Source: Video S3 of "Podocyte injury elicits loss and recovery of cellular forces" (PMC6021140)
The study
Podocytes are kidney cells that form part of the blood filter. The authors use elastic resonator interference stress microscopy (ERISM) to map the forces that cultured human and mouse podocytes exert on a soft, collagen IV-coated substrate, and apply puromycin aminonucleoside (PAN), a drug used as a model of podocyte injury.

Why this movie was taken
It is the mouse recording of PAN addition; a human line was filmed in the same way. The cells are differentiated mouse podocytes, with PAN at 25 µg/ml. Left: phase-contrast image. Right: ERISM map of the same field, with colour giving vertical substrate displacement from -200 nm (dark blue/black, indented) through 0 (orange) to +200 nm (white, raised). No fluorescent marker is used. The printed clock (hh:mm) runs from 00:00 to 10:50 over 66 frames, so about 10 min per frame; whether 00:00 is the exact moment of PAN addition is not stated. Scale bar 100 µm.

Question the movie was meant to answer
Do the cells' shape, attachment and substrate displacement change during PAN treatment, and if so, how and when?

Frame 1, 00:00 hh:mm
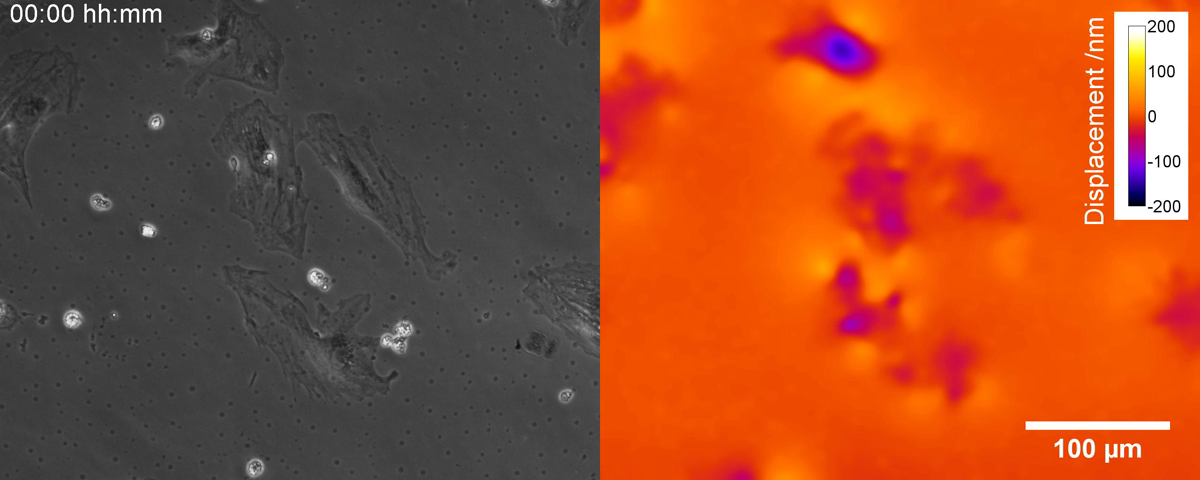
Podocytes hold onto the glomerular basement membrane against filtration pressure, using integrins coupled to a contractile actin-myosin cytoskeleton. In the kidney they interlock through foot processes to complete the filter. These cultured cells are instead mostly separate, and each grips soft collagen IV on its own. Tension between its adhesions tends to lift the substrate near the edge, while the cell body is pressed down in balance, the pattern also reported for resting mouse podocytes on collagen IV (PMC12159891). ERISM reads this vertical part of the force, so loss of contractility or of adhesion should both flatten the map. PAN, known from other work to disturb podocyte actin and adhesion (PMC3572151), tests how well that mechanical hold survives.

At this point the podocytes are attached and loaded. They are thin and widely spread, with angular edges, drawn-out tips and lengthwise striations that are probably actin stress fibres. Beneath most of them the substrate is indented in several patches of roughly 35-85 nm, with weak uplift beside some, suggesting force shared among many adhesion sites. The uppermost cell presses hardest, about 135 nm in one focused pit. The small, round, refractile bodies leave little or no imprint, so they are probably loosely attached or dead cells. Since the time of PAN addition is unknown, this is a starting state, not necessarily an untreated one.

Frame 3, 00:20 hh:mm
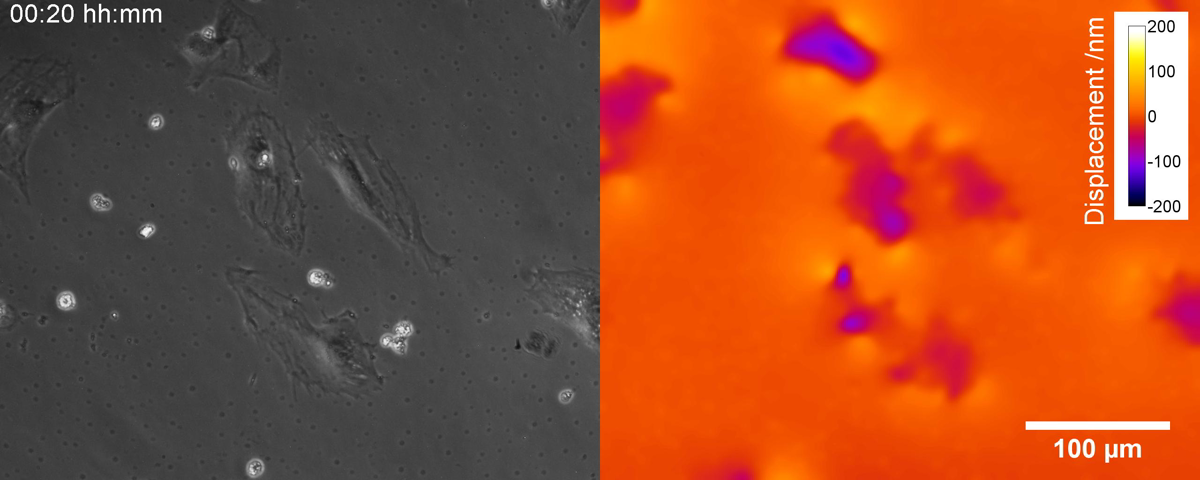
The podocytes are pulling in their thin margins while pressing harder on the substrate, so this looks more like contraction than loss of grip. Most of the shape change comes in the first 10 min, then slows. The central cell narrows as its thin flanks withdraw, and the lower cell loses the flap toward its neighbour and the drawn-out tip at its far end. A separate small pit under the lower cell's margin, between that flap and the tapered end, nearly vanishes as the margin draws in, as expected if the adhesions there let go.

Elsewhere the load is kept or rises, so that the indented volume of the field grows by roughly a quarter: the central cell's separate pits deepen and merge, and the pits near the lower cell's tapered end sharpen. The uppermost cell spreads its force instead, its pit becoming broader but slightly shallower. Probably myosin tension rose and broke the weakest peripheral adhesions, loading those that remain.

This could be an early PAN effect, but a response to medium addition fits too: one round body shifted in the same first step, then stayed put, confirming that it was loosely attached.

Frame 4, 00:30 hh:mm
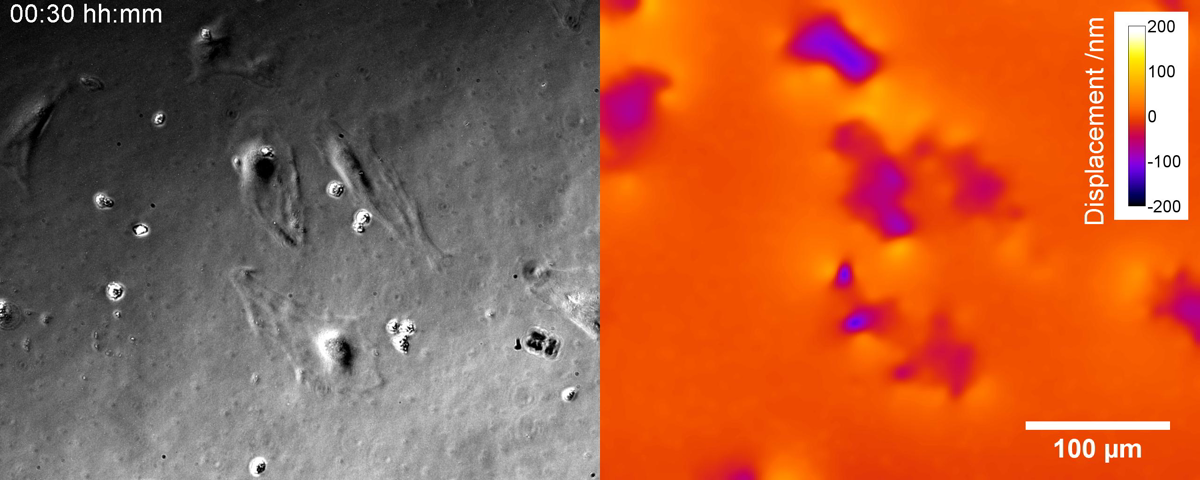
The podocytes keep and slightly raise their grip through what was probably a fluid disturbance. Several round bodies are carried to new places within 10 min, some ending up beside the right-hand central cell, while others barely move. That selective movement fits loosely held or dead cells swept by flow. The podocytes stay where they were, and their indentations keep nearly the same outlines. Depth rises a little under the cells at the left and right edges, and in the deeper pit at the lower cell's tapered end, from about 90 to nearly 120 nm. Their integrin adhesions and actomyosin tension are therefore still intact.

The domed, shadowed look of the cell bodies is probably optical, since contrast changes across the whole field without a matching change in force, so it should not be read as rounding.

Moved bodies and altered optics together suggest that medium, perhaps containing PAN, was added in this interval. The washout recording of the same field shows a similar abrupt contrast change within its first 10 min, which supports handling of the dish as the cause. If so, the margin retraction seen earlier came before PAN. No mechanical response to the drug is yet clear.

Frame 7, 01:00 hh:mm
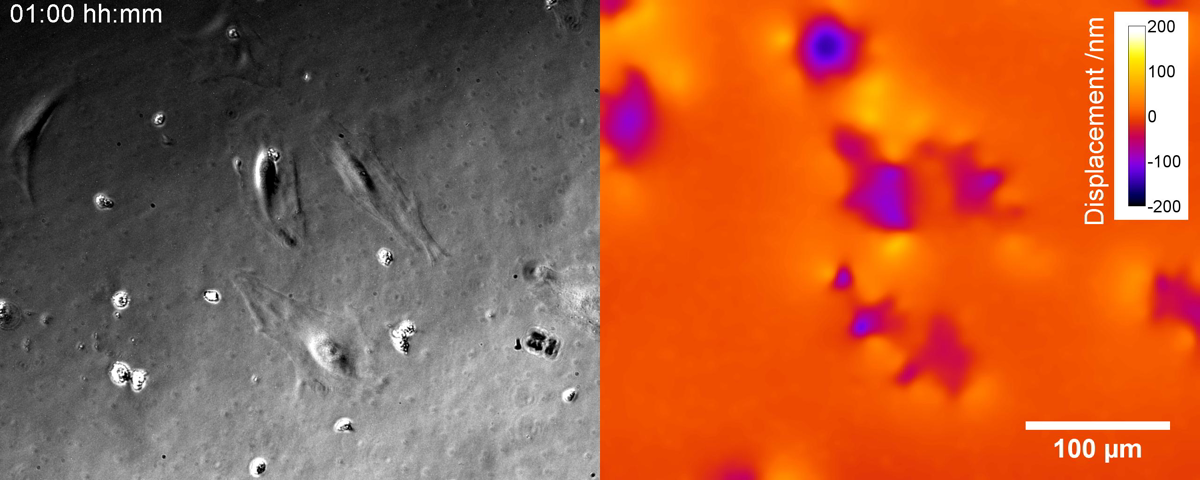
The podocytes are drawing inward while staying anchored, and most now press harder: the indented volume of the field rises by about a sixth in 30 min. The uppermost cell changes shape most: its long, slanted indentation holds until 00:40, then rounds up and deepens to roughly 140 nm by 01:00. Debris crosses this cell at 00:50, but the pit deepens further once it has gone, so the change is probably real. The pit under the left-edge cell deepens from about 70 to 95 nm and that under the right-hand neighbour from about 50 to 80 nm. The central cell gathers its body into a narrow, bright-edged ridge, leaving thin strands at its flanks, while the pits beneath it merge and the substrate between it and the uppermost cell rises slightly. Stronger actomyosin tension pulling on fewer, more central adhesions would explain this; lost contractility would not.

The response is uneven, since the lower cell's two small pits and the right-edge cell weaken slightly, the lower cell while its body elongates.

Loose bodies keep drifting between frames, so their movement alone cannot date PAN addition; the sudden optical change at 00:30 remains the better clue. The contraction could be early drug action or ordinary remodelling.

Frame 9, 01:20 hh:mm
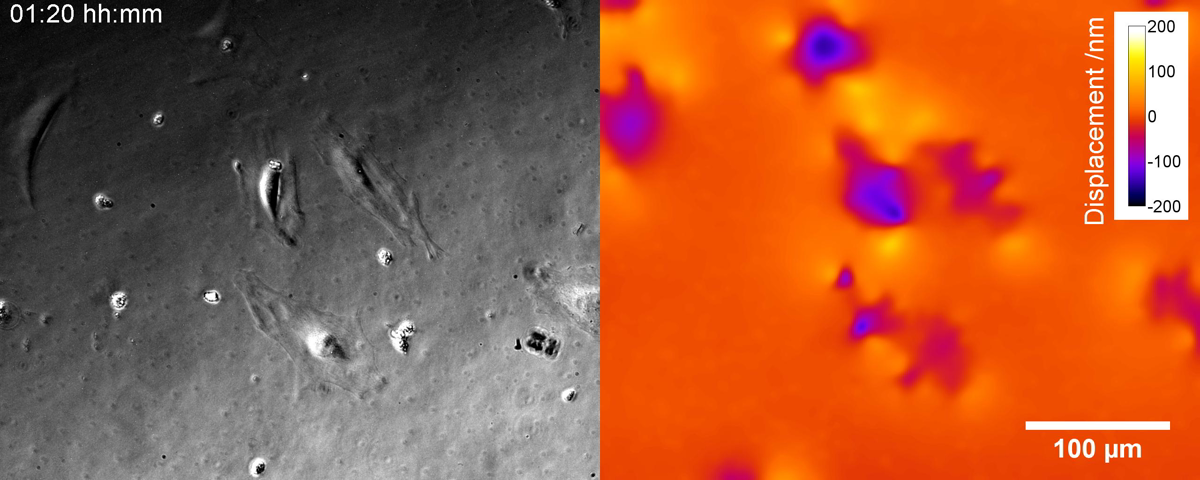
The central podocyte is still tightening, and it now loads one end most. Its merged indentation deepens at each step from about 100 to 135 nm, with the deepest point near the tapered tail, and the substrate just beyond that tail rises further. A stronger pit beside stronger uplift fits actomyosin pulling on a firmly held tail adhesion as the body narrows into a crescent between its thin flanking strands.

No other cell deepens this much. The uppermost cell stays near 145 nm while its pit spreads into an angular shape, suggesting that force now reaches several adhesion sites. The neighbour to the right of the central cell spreads its load into shallower but wider lobes, so its total indentation still grows, while the right-edge cell weakens slightly. The lower cell's body shifts a few micrometres toward its tapered end, and the nearer tapered-end pit holds at 105-120 nm.

So force is being redistributed cell by cell while the total for the field still creeps up, with no general loss of grip. This could be early PAN action or ordinary remodelling.

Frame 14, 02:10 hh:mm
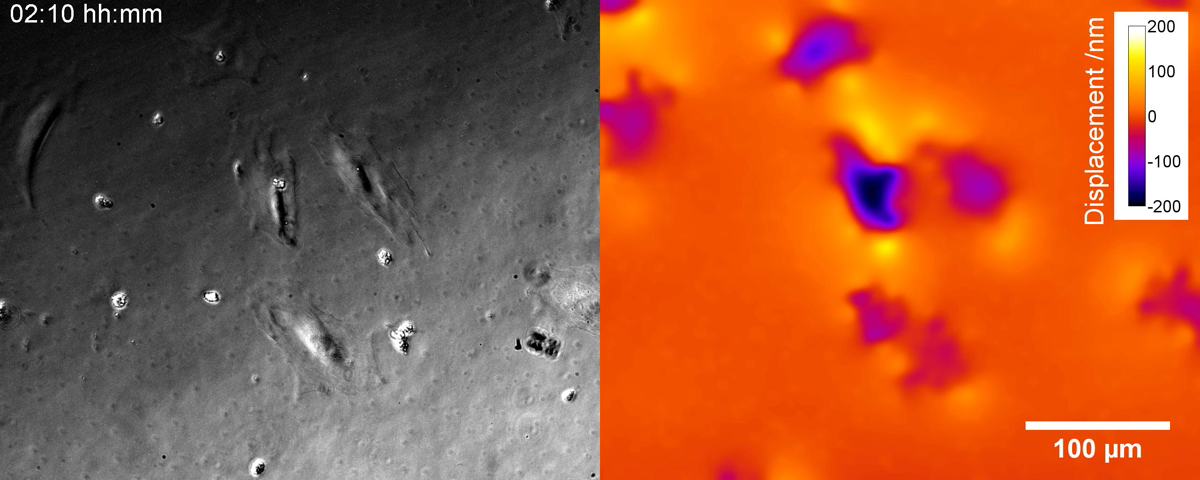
The central podocyte keeps building tension, but its peak load moves from the tail to beneath the body. The pit by the tail deepens first, until about 01:40. The whole indentation then sinks, reaching about 190 nm under the body by 02:10, near the limit of the scale. The substrate rises further beyond both ends, so the cell is probably pulling upward on firmly held end adhesions while actomyosin tension along its length presses the body down. Its right-hand neighbour now follows, gathering scattered lobes into one deeper, rounded pit.

The lower cell loses ground at its tapered end: the tip draws back toward the body and the outermost pit fades and shifts inward. The stronger pit beside it first takes up load, deepening to about 130 nm at 01:50, then drops to about 75 nm by 02:10. Its adhesions there have probably let go or been remodelled in turn. The uppermost cell drops from about 145 to 90 nm by 01:40, then partly recovers in a slanted pit, and the left-edge cell weakens.

Rising and falling forces in neighbouring cells, with the total for the field still increasing, argue against uniform loss of contractility; a drug effect remains unproven.

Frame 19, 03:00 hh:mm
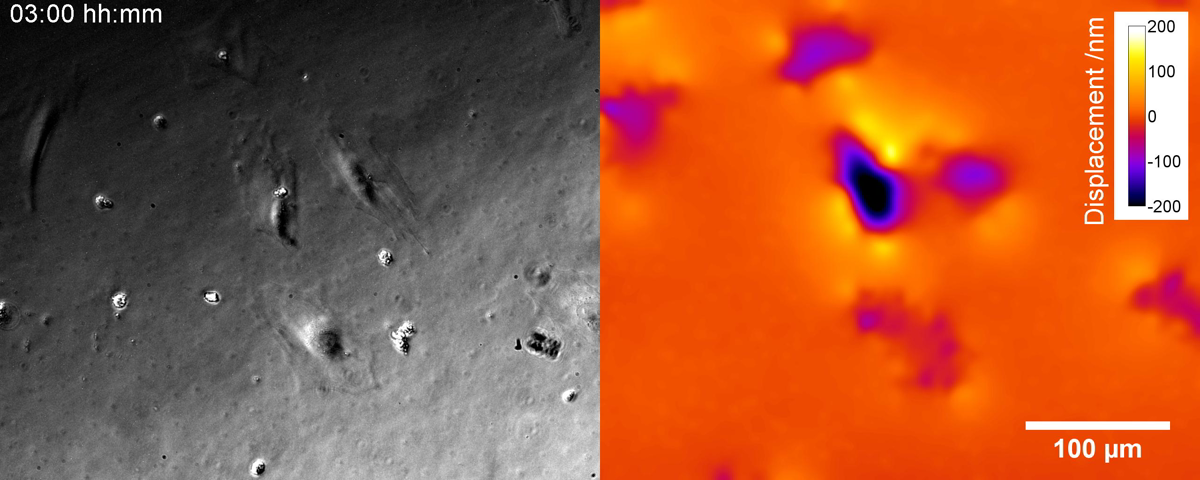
The central podocyte keeps tightening and is now far outside its neighbours' range. Its indentation passes the 200 nm limit of the map by 02:20, so the true peak is unknown, but the saturated area keeps growing while the lobed outline merges into one slanted trough. The body shortens toward its tail as force concentrates. Uplift beyond the tail weakens while uplift along both flanks strengthens, sharpest on the side facing the right-hand neighbour by 03:00. The main upward pull has therefore probably passed from tail to flank adhesions, so my picture of force running mainly between end adhesions is now too simple.

The right-hand neighbour deepens slightly to about 100 nm, then loses the lower part of its pit as its long tip thins, consistent with weakening adhesions there. The lower cell reloads one small patch from 02:30 to 02:50, then relaxes, while its body becomes more compact. The uppermost cell weakens a little. Local adhesion turnover still fits better than general loss of contractility.

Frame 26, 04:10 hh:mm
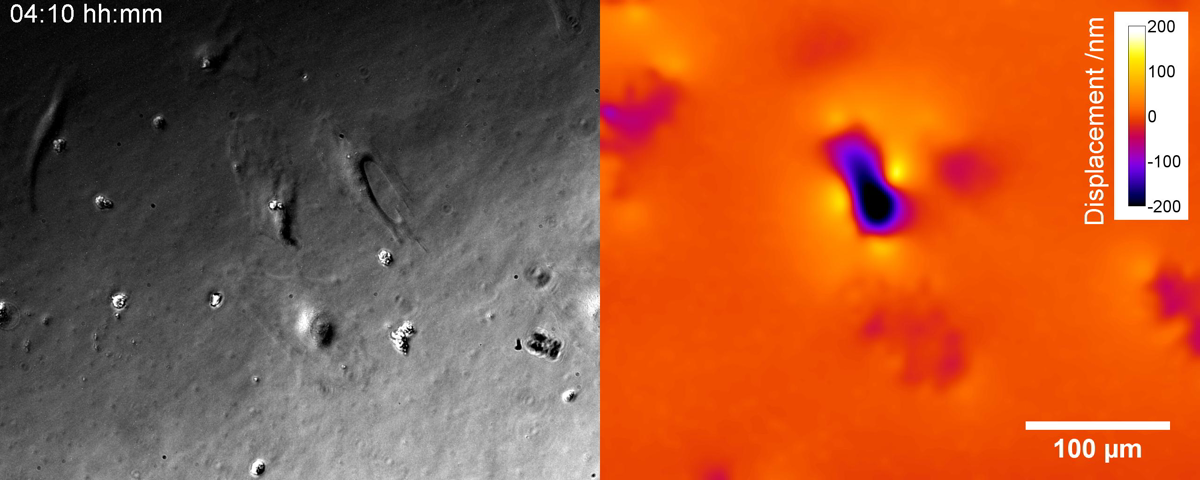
The podocytes are now losing hold in several places at once, the first coordinated fall in force. The uppermost cell goes first: its pit fades in place from about 100 nm to barely detectable, mostly between 03:20 and 03:50, and its body then begins to gather. The right-hand neighbour holds about 100 nm until 03:40, then drops to roughly 40 nm. Before its force falls, a small gap opens in its thin sheet between body and flank, clear by 03:20. The gap then lengthens into an oval of bare substrate between the body and a thin remaining strand, probably as peripheral adhesions release and the sheet retracts. The lower cell's patches also shallow as its spread margin becomes indistinct around a compact body. Fading without a new pit nearby suggests lost tension or adhesion, which ERISM alone cannot separate.

The central podocyte stays strongly anchored: its saturated core grows until 03:30, shrinks until 04:00, then partly recovers with sharper flank uplift. The left- and right-edge cells also retain pits, but the right-edge one drops from about 65 to 40 nm between 03:40 and 03:50, the same 10 min in which the right-hand and lower cells fall sharply.

Such near-simultaneous falls weaken my preference for local turnover alone; PAN injury with a shared onset is now more plausible, though unproven without an untreated control.

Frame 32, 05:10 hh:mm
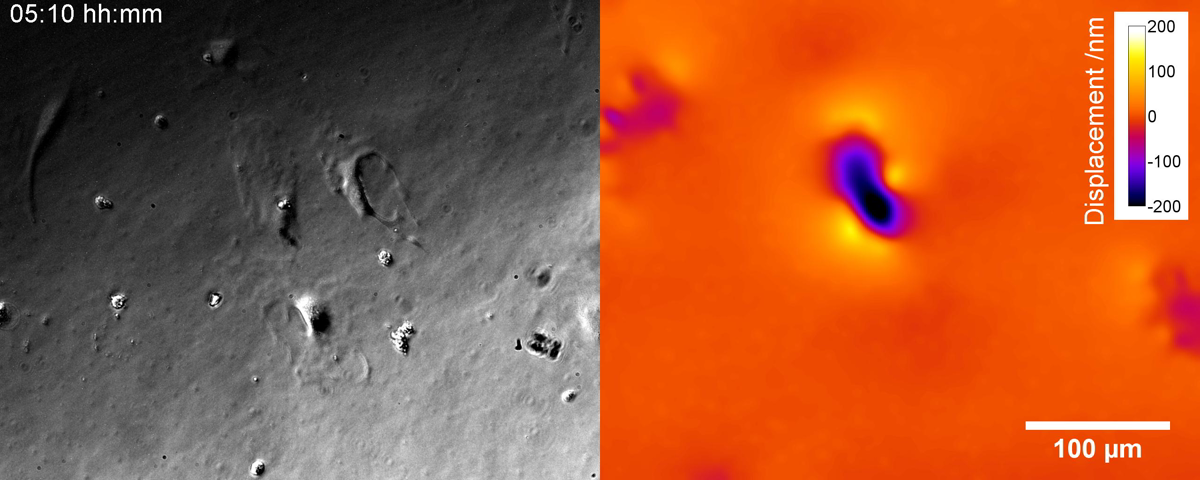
Two more podocytes now lose almost all measurable force while staying on the substrate, so the mechanical failure comes before any visible detachment. The right-hand neighbour goes first: its remaining pit of about 40 nm is nearly flat by 04:40, while the gap in its sheet widens. That leaves the body squeezed along one side of an oval of bare substrate, with a thin strand along the other and ruffled material behind the body. Retraction without load suggests weak adhesions or slack actomyosin rather than departure. The lower cell fades patch by patch. One outer patch, with slight uplift beside it, briefly holds at 04:20-04:30, then all are nearly gone by 05:10 as the body becomes compact and domed inside wavy, thin margins. Its peripheral adhesions are probably releasing in turn. The uppermost cell, already unloaded, shows the next step: its wide sheet draws up into a compact body by about 04:50.

The central podocyte still exceeds the map's limit, over a core that shrinks to about a quarter by 04:40 and then partly regrows. Uplift weakens on the flank facing the right-hand neighbour and builds around the tail and opposite flank from 05:00, so its anchorage is shifting. The edge cells also keep their pits, which rules out a uniform loss of force; staggered PAN injury remains plausible.

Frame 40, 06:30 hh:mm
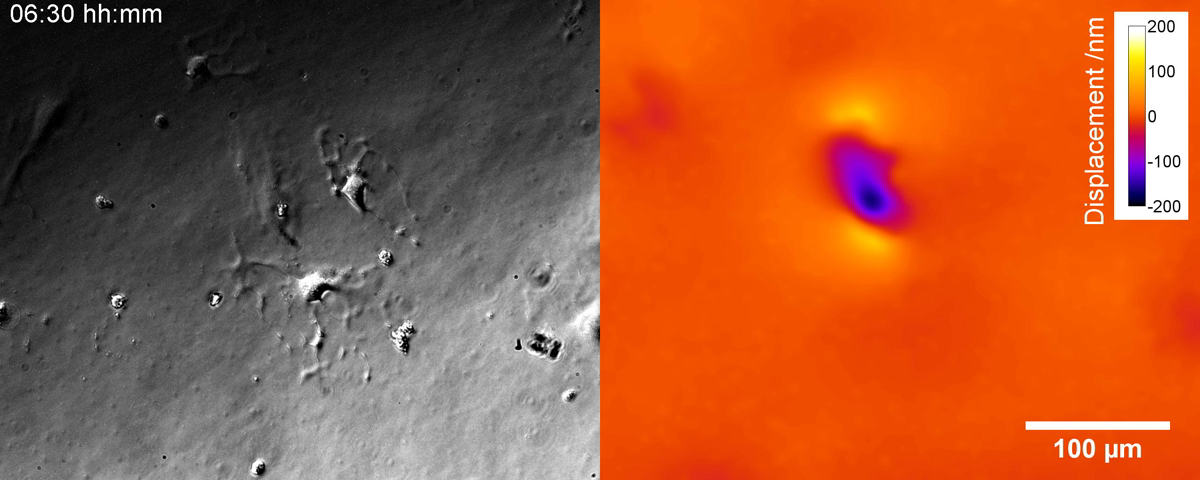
The loss of force now reaches every loaded podocyte, including the central one, so the edge cells were late rather than spared, and their pits no longer argue against a field-wide failure. The left-edge cell fades in place from about 70 nm at 05:10 to about 33 nm by 05:40, and the right-edge cell from about 45 to 22 nm by 06:00; both are faint traces by 06:30.

The central podocyte holds a saturated core until about 06:00, while uplift on the flank facing the right-hand neighbour sharpens up to 05:50. By 06:20 that uplift is mostly lost and the core is back within scale, leaving a peak near 160 nm at 06:30. Uplift remains mainly beyond the two ends, so its flank adhesions have probably released or slackened while its end adhesions still hold.

The already unloaded cells collapse into compact bodies with branched, beaded strands, the right-hand and uppermost cells mostly by 05:50 and the lower cell by 06:30. These strands are probably retraction fibres left at residual attachments, though some may be new protrusions. With force failing before this collapse, progressive PAN injury is now the better reading, still without a control.

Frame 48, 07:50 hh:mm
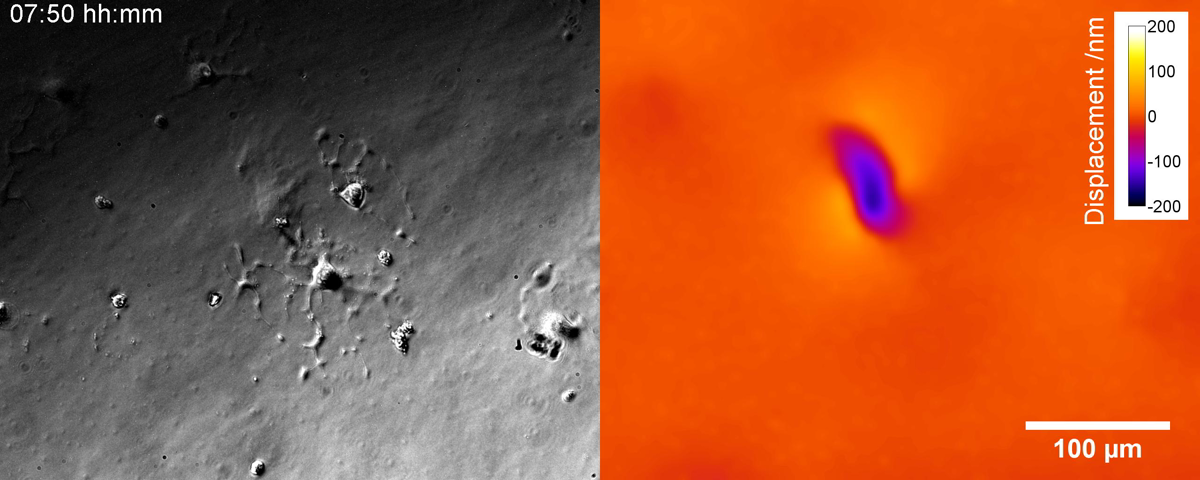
The podocytes are now collapsing with almost no measurable load, while the central cell still grips but is losing its end anchorage. The central cell briefly reloads at 06:40, to about 180 nm, and stays at roughly 165-175 nm until about 07:10. Its indentation then narrows, and by 07:50 the peak is near 145 nm. The uplift beyond its ends fades and slides toward opposite flanks, so its end adhesions have probably slackened or let go, leaving force on fewer sites.

The left-edge cell collapses from a long, thin shape to a compact body with branched remnants, mostly by 07:20, as its faint pit disappears. The right-edge cell's body gathers inward by about 20 µm from 06:50, leaving curved thin margins. The right-hand neighbour and the lower cell round up further among increasingly beaded strands. Body movement with little imprint suggests that some cortical contraction persists but is poorly coupled to the substrate. That favours adhesion loss over simple relaxation, though ERISM cannot settle this. The bodies remain tethered, consistent with progressive PAN injury.

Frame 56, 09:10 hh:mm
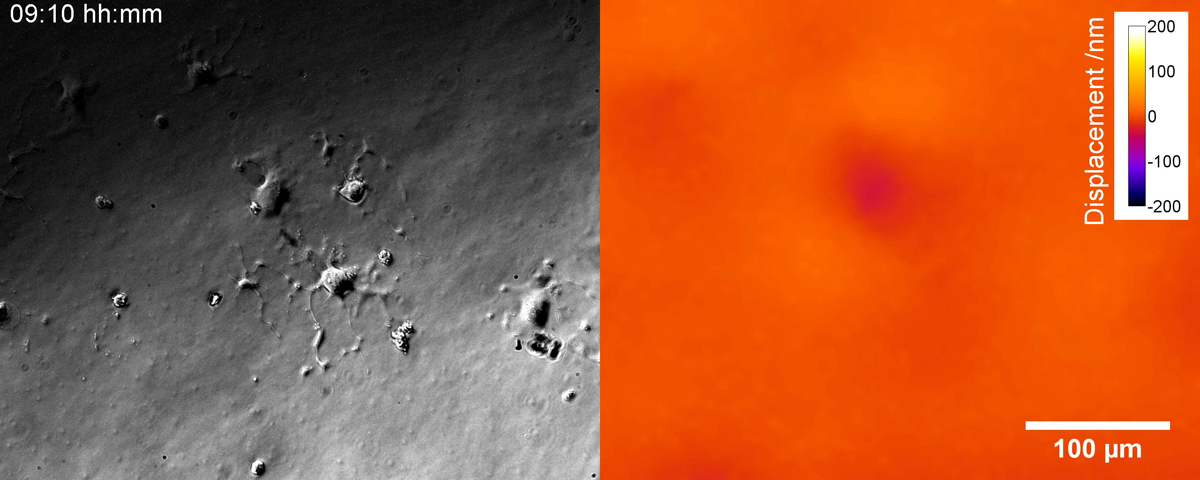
The central podocyte, the last to hold on firmly, now fails mechanically. Its peak indentation falls from about 145 nm to roughly 30 nm, fastest between 07:50 and 08:30 and then more slowly. Uplift along its flanks fades with the pit, leaving only a weak, broad rise beyond one end. The sharp, elongated pit keeps a thin pointed end until about 08:50, then becomes round and diffuse, so the opposing pulls at its end and flank adhesions have probably slackened or released. The cell begins to gather into a domed body with a curved thin remnant mostly after 08:30, once much of the force has gone. It thus repeats the force-before-collapse order of its neighbours, about four hours later.

The right-edge cell's body moves about 15-20 µm further inward, mostly by 08:40, among knobbly, branched margins, with almost no imprint. That again suggests poor coupling to the substrate rather than absent contractility. The cells remain in place, so PAN injury still looks like progressive loss of grip without visible full detachment.

